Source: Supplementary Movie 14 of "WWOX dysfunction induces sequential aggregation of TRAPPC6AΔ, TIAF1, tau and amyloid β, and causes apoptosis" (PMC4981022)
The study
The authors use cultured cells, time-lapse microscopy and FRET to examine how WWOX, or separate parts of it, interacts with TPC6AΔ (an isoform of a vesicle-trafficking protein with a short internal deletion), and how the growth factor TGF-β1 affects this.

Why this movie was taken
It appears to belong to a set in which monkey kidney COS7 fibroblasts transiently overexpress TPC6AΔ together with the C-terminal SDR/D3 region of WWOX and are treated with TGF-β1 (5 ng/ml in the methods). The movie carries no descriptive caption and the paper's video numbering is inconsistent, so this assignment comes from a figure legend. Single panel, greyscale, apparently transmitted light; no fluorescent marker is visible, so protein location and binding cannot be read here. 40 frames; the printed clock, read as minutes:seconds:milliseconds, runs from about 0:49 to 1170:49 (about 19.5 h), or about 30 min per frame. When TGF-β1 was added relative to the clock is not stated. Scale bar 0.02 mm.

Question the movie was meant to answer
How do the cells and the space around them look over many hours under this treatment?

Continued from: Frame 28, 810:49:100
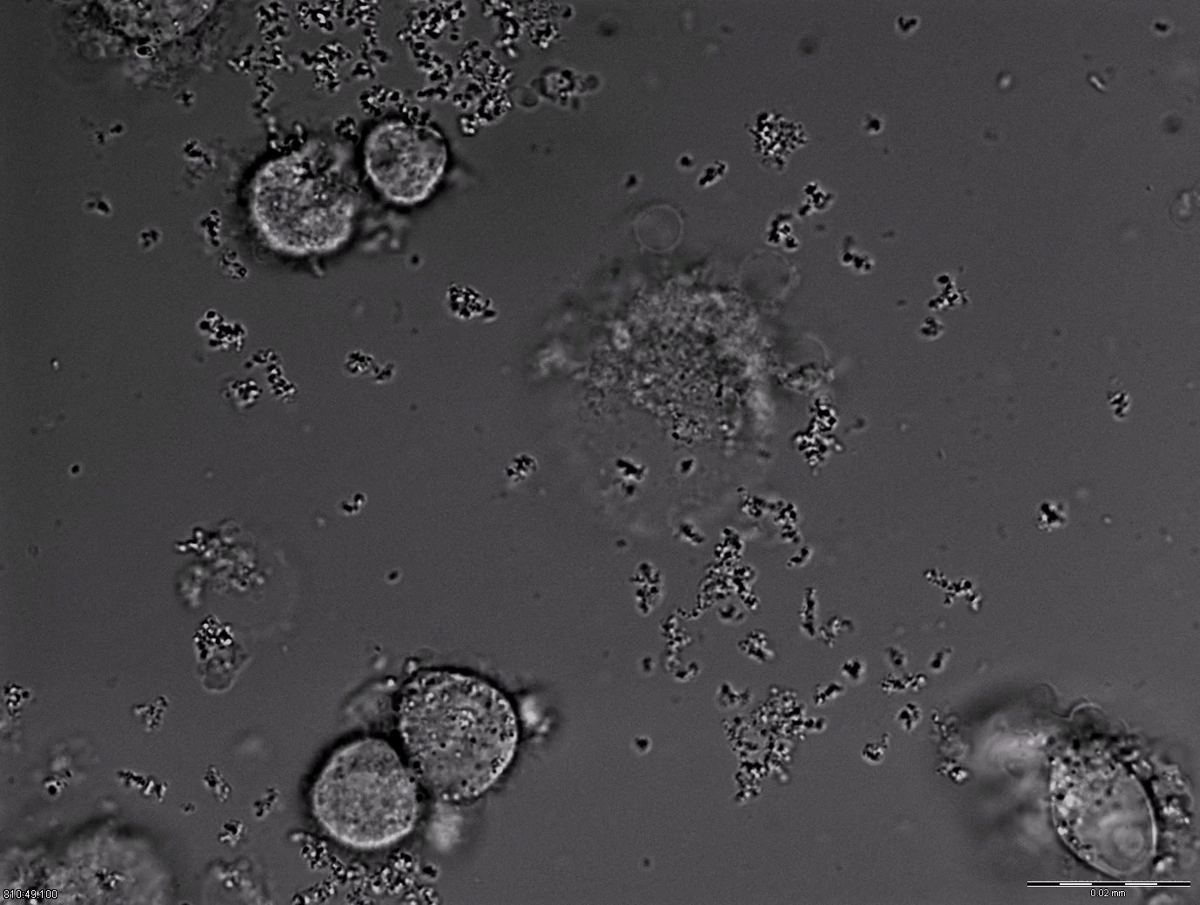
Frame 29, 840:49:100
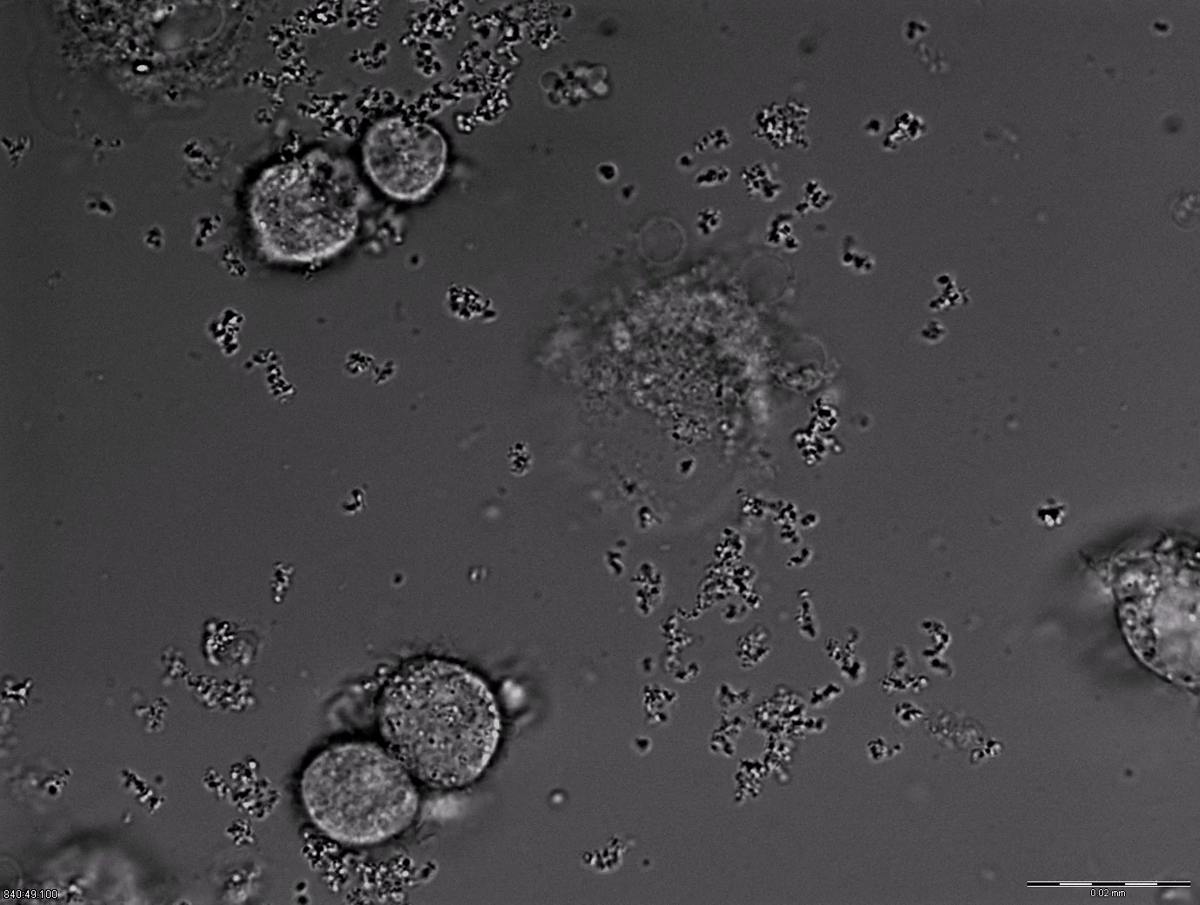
The drifting damaged cell has travelled faster than the structures around it, another 25 µm or so up and to the right, and is now partly out of view. Its blurred companion no longer shows beside it, so they may have separated, although rolling or a change in height could hide it. Granules now line the inside of its sharp boundary around a clearer region. That makes a swollen nucleus less likely, and a vacuolated or shrunken cell body more likely. A faint granular scrap near its former flank may be shed membrane.

At the upper-left margin, a thick cell has become a low granular sheet with a round inclusion and a faint, wide border. Lysis resembling the central cell's is possible, but so is respreading around a nucleus.

The thin-walled ghost left of the lower pair has gone after at most an hour, consistent with drift or breakup, while the small granular sac below it stayed in place among loose clusters and must be better stuck down. The pair turned less than 10° and stays adherent. Fresh granules dot the ground above the unchanged central remnant, probably redistributed.

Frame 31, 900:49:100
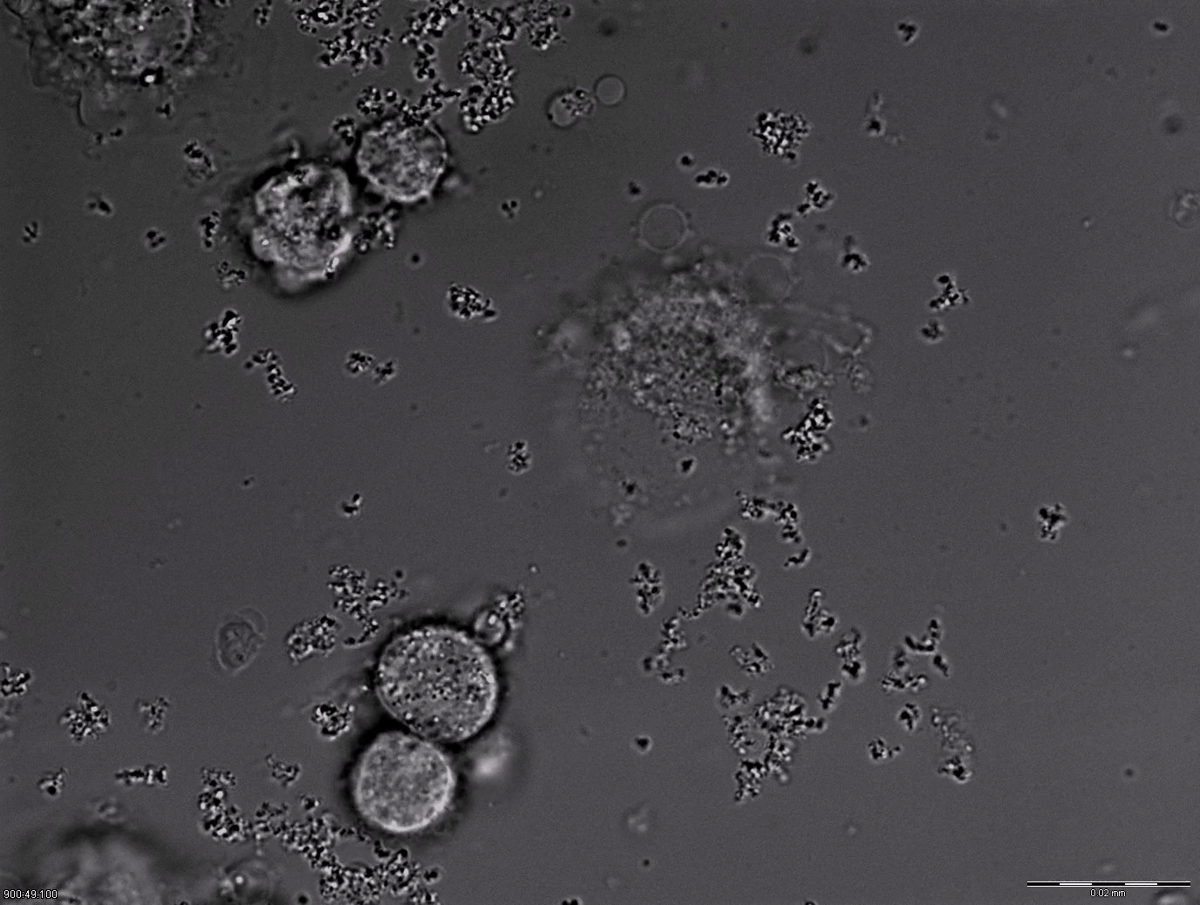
The upper vacuolated cell has moved from rounding into what looks like vigorous blebbing: its margin stayed nearly circular for the first half hour, then broke into lobes on the side away from its companion. Bulges like these form where cytoplasm pushes membrane off a contracting cortex. The coarser interior suggests stress, but stressed cells can recover from marked blebbing [PMC10329692], and the edge is still refractile, so lysis is not shown. The companion's surface has also roughened.

The lower pair resumed turning, about 20° and then 10°, while staying adherent, so attachment to the substrate is still weak. The lower partner became rounder and slightly smaller, while granules gathered beside the upper one, consistent with drift or capture.

The low sheet at the upper-left margin keeps an oval, nucleus-like inclusion and has regained a dark curved body edge, with a ragged, wavy border beyond it. A living cell with a ruffled lamella fits better than lysis, though a small thin-walled blister leaves injury possible. The sac left of the pair lost its granules yet kept its thin wall, so they were probably only stuck to it. The drifting cell has left view, and the central remnant's membrane finger has lengthened without recovery.

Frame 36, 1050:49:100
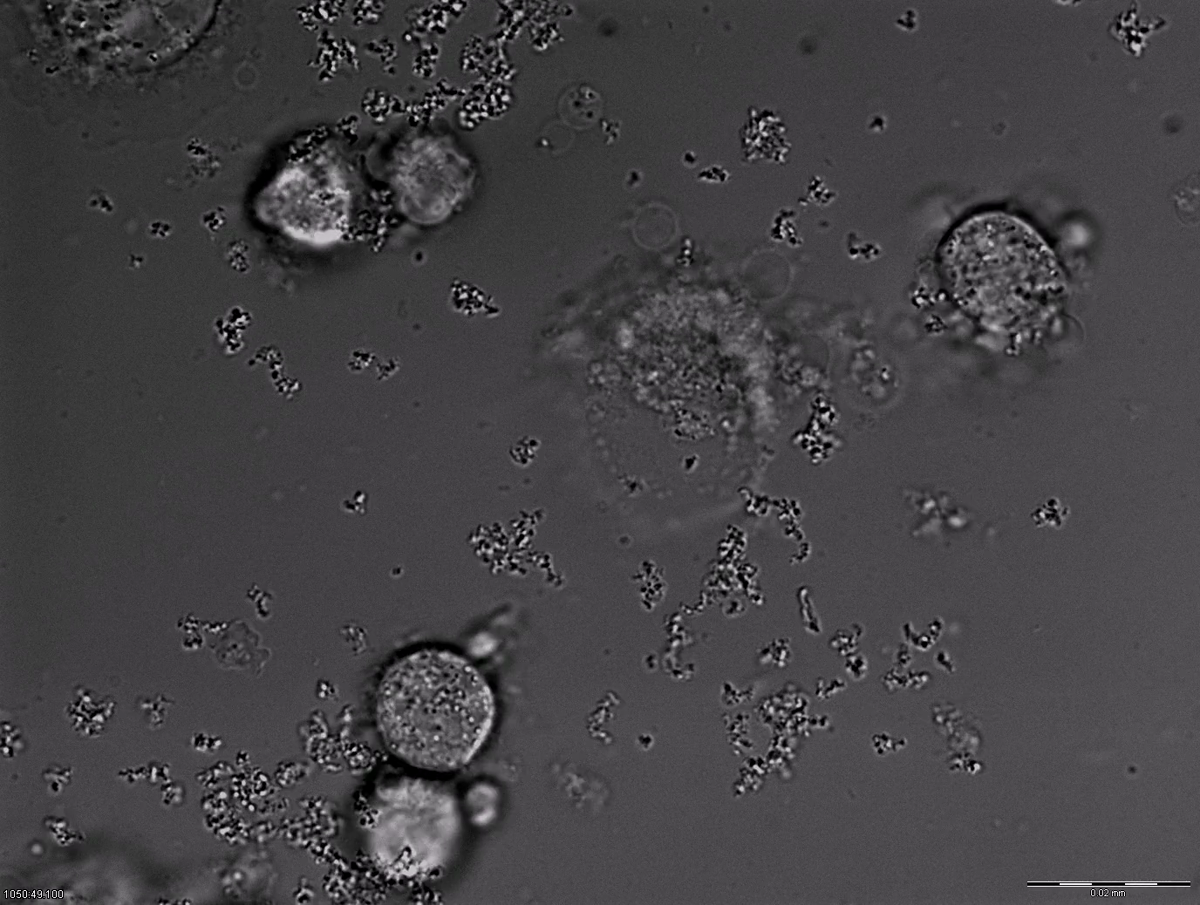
The blebbing upper cell still has a working cortex. Its lobes kept changing place and rounded out for about an hour and a half, then largely disappeared over the last hour, leaving a compact, refractile wedge. Actomyosin probably reassembled under the bulges and pulled them in, though the cell sits partly out of focus. Blebbing here is thus not yet a sign of lysis; apoptosis remains possible.

The lower pair stays adherent, but its turning has nearly stalled. The lower partner moved about 6 µm and lost its crisp outline late, so it may be lifting off. In the fluorescence of the same field its protein, spread through the whole cell until the last hour, has drawn toward the contact face into one bright spot, so internal injury or fragmentation may have begun.

The central remnant's membrane finger has rounded into a thin-walled, granule-bearing vesicle, as membrane without cytoskeletal support would; the sac left of the pair has crumpled, probably collapsed. At the upper-left margin the cell flattened, then drew up a sharp curved edge again, as a living cell that alternates between spreading and contracting would. A rounded cell with attached blisters entered from the right, moving about 20 µm in the last half hour, probably adrift.

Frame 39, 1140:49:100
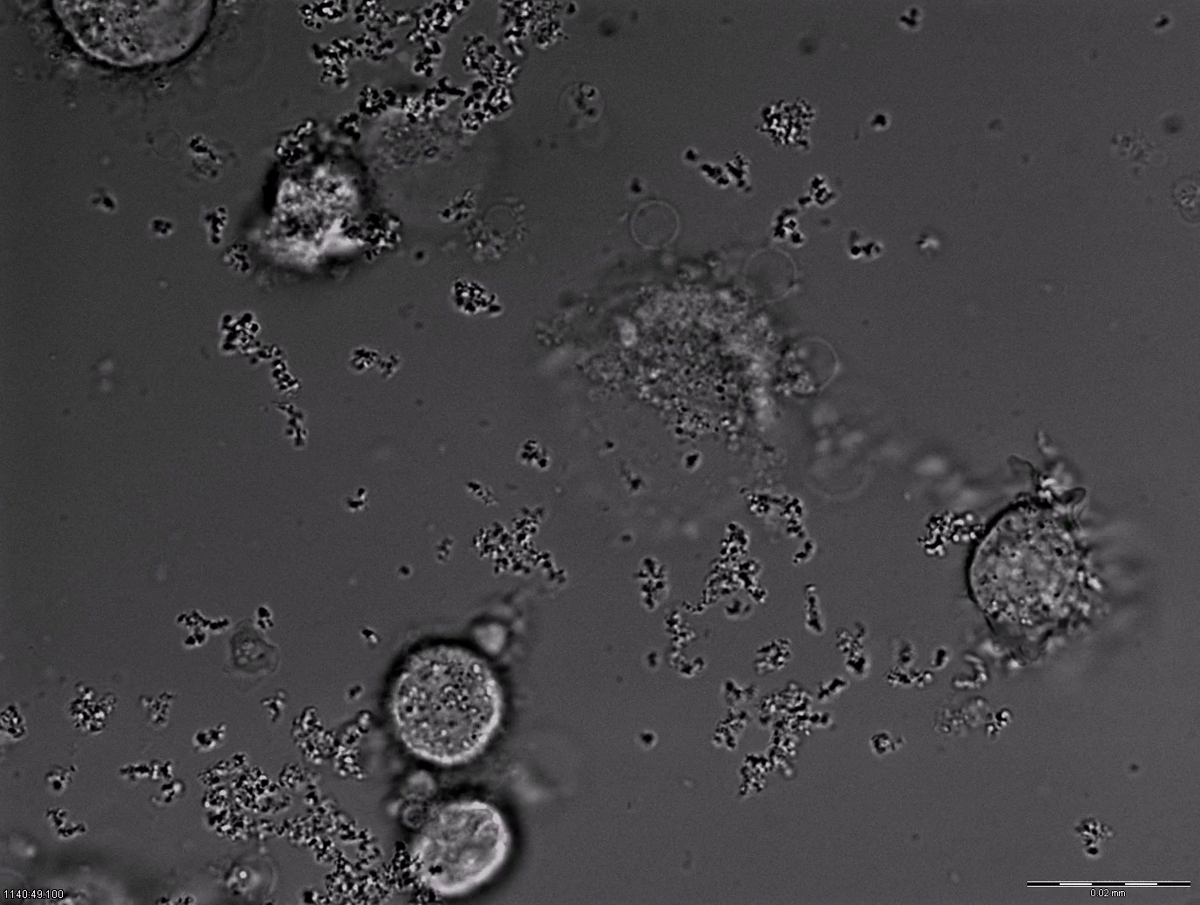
The upper companion cell has probably lysed. Within the first half hour it lost its refractile outline and swelled from about 12 to 15 µm, and over the next hour it faded to a granular patch inside a wide, faint border. The vacuolated cell beside it stays refractile, so focus is an unlikely explanation. In the fluorescence of the same field the companion's weak signal fell by about 40% in that first half hour while its neighbour's did not, so membrane failure with loss of cytoplasm fits, as in the central cell.

The lower pair held contact for an hour, then parted in the last half hour, leaving a gap of a few micrometres with small vesicles beside it. The lower partner's edge is sharp again, so a change in height explains part of its earlier blur. Its fluorescent protein, however, is now broken into separate bright bodies and a crescent, so injury is likely even without lysis.

The drifting cell swung past the central remnant, then moved about 20 µm away, taking a granule cluster from the remnant's edge. This strongly supports capture of granules by cell surfaces. A faint trail behind it may be stretched remnant membrane.

At the upper-left margin, a smooth, thick-rimmed cell body now stands within a granular skirt, continuing that cell's contraction.

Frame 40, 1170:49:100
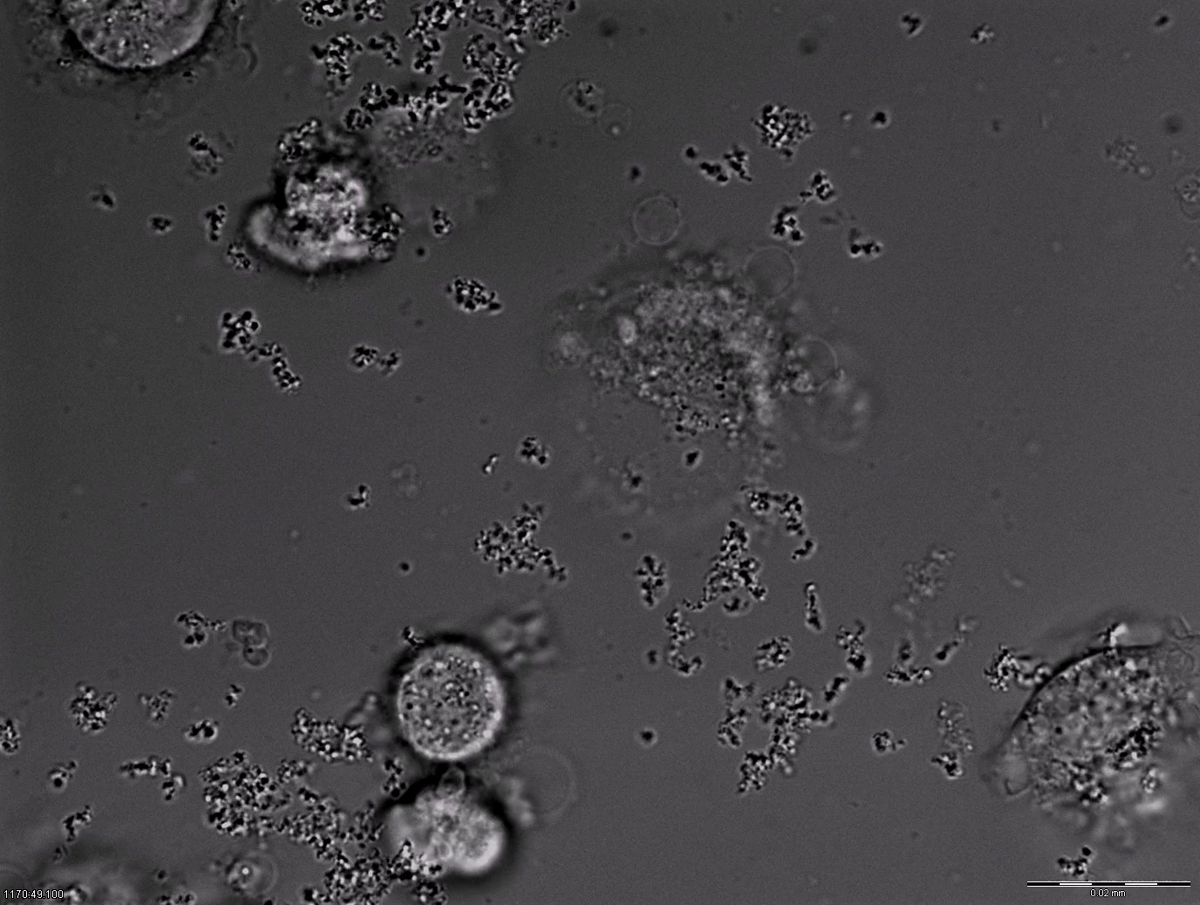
The surviving cells are still losing shape and attachment as the movie ends. The lower partner of the pair has changed from a smooth oval to a broader, lobed body, with a small vesicle in the gap and a faint, thin-walled blister about 7 µm wide beside it. Renewed blebbing is likely. Its refractile margin gives no evidence of lysis, but in the fluorescence of the same field its protein now sits mainly in a few bright bodies toward the gap, which suggests fragmentation. Its partner keeps a sharp edge and an even signal. The upper vacuolated cell has pushed out a smooth side lobe, so its cortex remains unstable rather than settled.

The drifting cell, if it is the same one, moved another 20 µm or so and looks much larger, through swelling, flattening or a turn. The faint trail toward the central remnant has gone, leaving a blurred sac there, as if stretched membrane had broken and retracted.

The central and upper remnants show no recovery, supporting lysis. Over 19.5 hours, spread cells gave way mostly to rounded bodies, ghosts and redistributed granules. Strong expressors and cells near background both rounded and both include one that lysed, so without a control neither the proteins nor TGF-β1 can be assigned as the cause.

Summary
Adherent fibroblasts hold their shape by balancing actomyosin tension against substrate adhesions; here adhesion was lost and at least two cells then died. At 0:49 the central cell was thinly spread with a visible nucleus. It retracted its pointed end by 30:49, leaving probable retraction fibres, and was fully rounded by 90:49. It never divided. It widened at 270:49, and by 300:49 it had collapsed into a low granular remnant with thin-walled blisters, losing about 40% of its fluorescence in a matching movie of the same field; it showed no recovery through 1170:49. Neighbours linked by strands contracted between 210:49 and 360:49. Another granular cell was reeled in as its tethers failed, and had gone by 570:49. Two lower cells adhered, swung around each other from about 750:49, and separated by 1140:49. An upper cell probably lysed just after 1050:49, whereas its vacuolated neighbour blebbed yet kept a refractile edge. Granular clusters appeared by 30:49 and were then repeatedly redistributed. Contraction, failing adhesion and eventual membrane failure probably connect these events.

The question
The movie answers the descriptive question partly. The central cell went from spread (0:49) to rounded (90:49), its tethered neighbours followed by 360:49, and a mixture of refractile rounded cells, lysed remnants and drifting bodies remained (420:49, 810:49, 1170:49). The space between them, largely smooth at first, gained granular clusters by 30:49, and later blisters and membrane ghosts. Granule cover peaked at about four hours and then fell, without the continued increase expected of free microbial growth. The granules carry almost none of the fluorescence seen in expressing cells, so aggregates of the tagged protein are not supported; precipitate, debris or untagged protein remain possible. Supplementary Movies 12, 13 and 15 show this same field in fluorescence. The central cell, the brightest at first, lysed first, but the upper cell that lysed was near background, and a lower cell that became bright survived lysis to the end, though its protein fragmented. Some cells already looked unhealthy at the start, and no untreated control or TGF-β1 addition time is shown. Transfection stress and repeated fluorescence excitation also remain possible causes, and this transmitted-light movie shows nothing about binding.

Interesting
First, blebbing did not predict lysis. The vacuolated cell blebbed at 900:49 and had largely withdrawn its lobes by 1050:49, while its less blebbed companion probably lysed. Neuronal cell lines can also recover from marked blebbing [PMC10329692]. Cortical repair may separate these fates. I am fairly sure of the reversal, less of the mechanism; labelled actin, a membrane-impermeant dye and a caspase reporter would test it.

Second, the central remnant kept its granular core and some fluorescent blisters for over 14 hours after a single abrupt loss of signal, without breaking into compact fragments. Widening just before the loss resembles necrotic swelling, which can precede membrane rupture [PMC10657445]. This suggests necrosis, or secondary necrosis, leaving an insoluble scaffold on the substrate and some blisters that still hold protein. Confidence in lysis is high, in the route moderate; timed propidium iodide, annexin V and caspase imaging, with necroptosis or caspase inhibitors, would distinguish the routes.

Third, cell surfaces gather and carry granules: a drifting cell took a cluster from the remnant's edge by 1140:49. Capture is likely, but the granules' origin is uncertain. Cell-free wells with and without TGF-β1, protein and DNA stains, mass spectrometry and microbial culture would identify them.

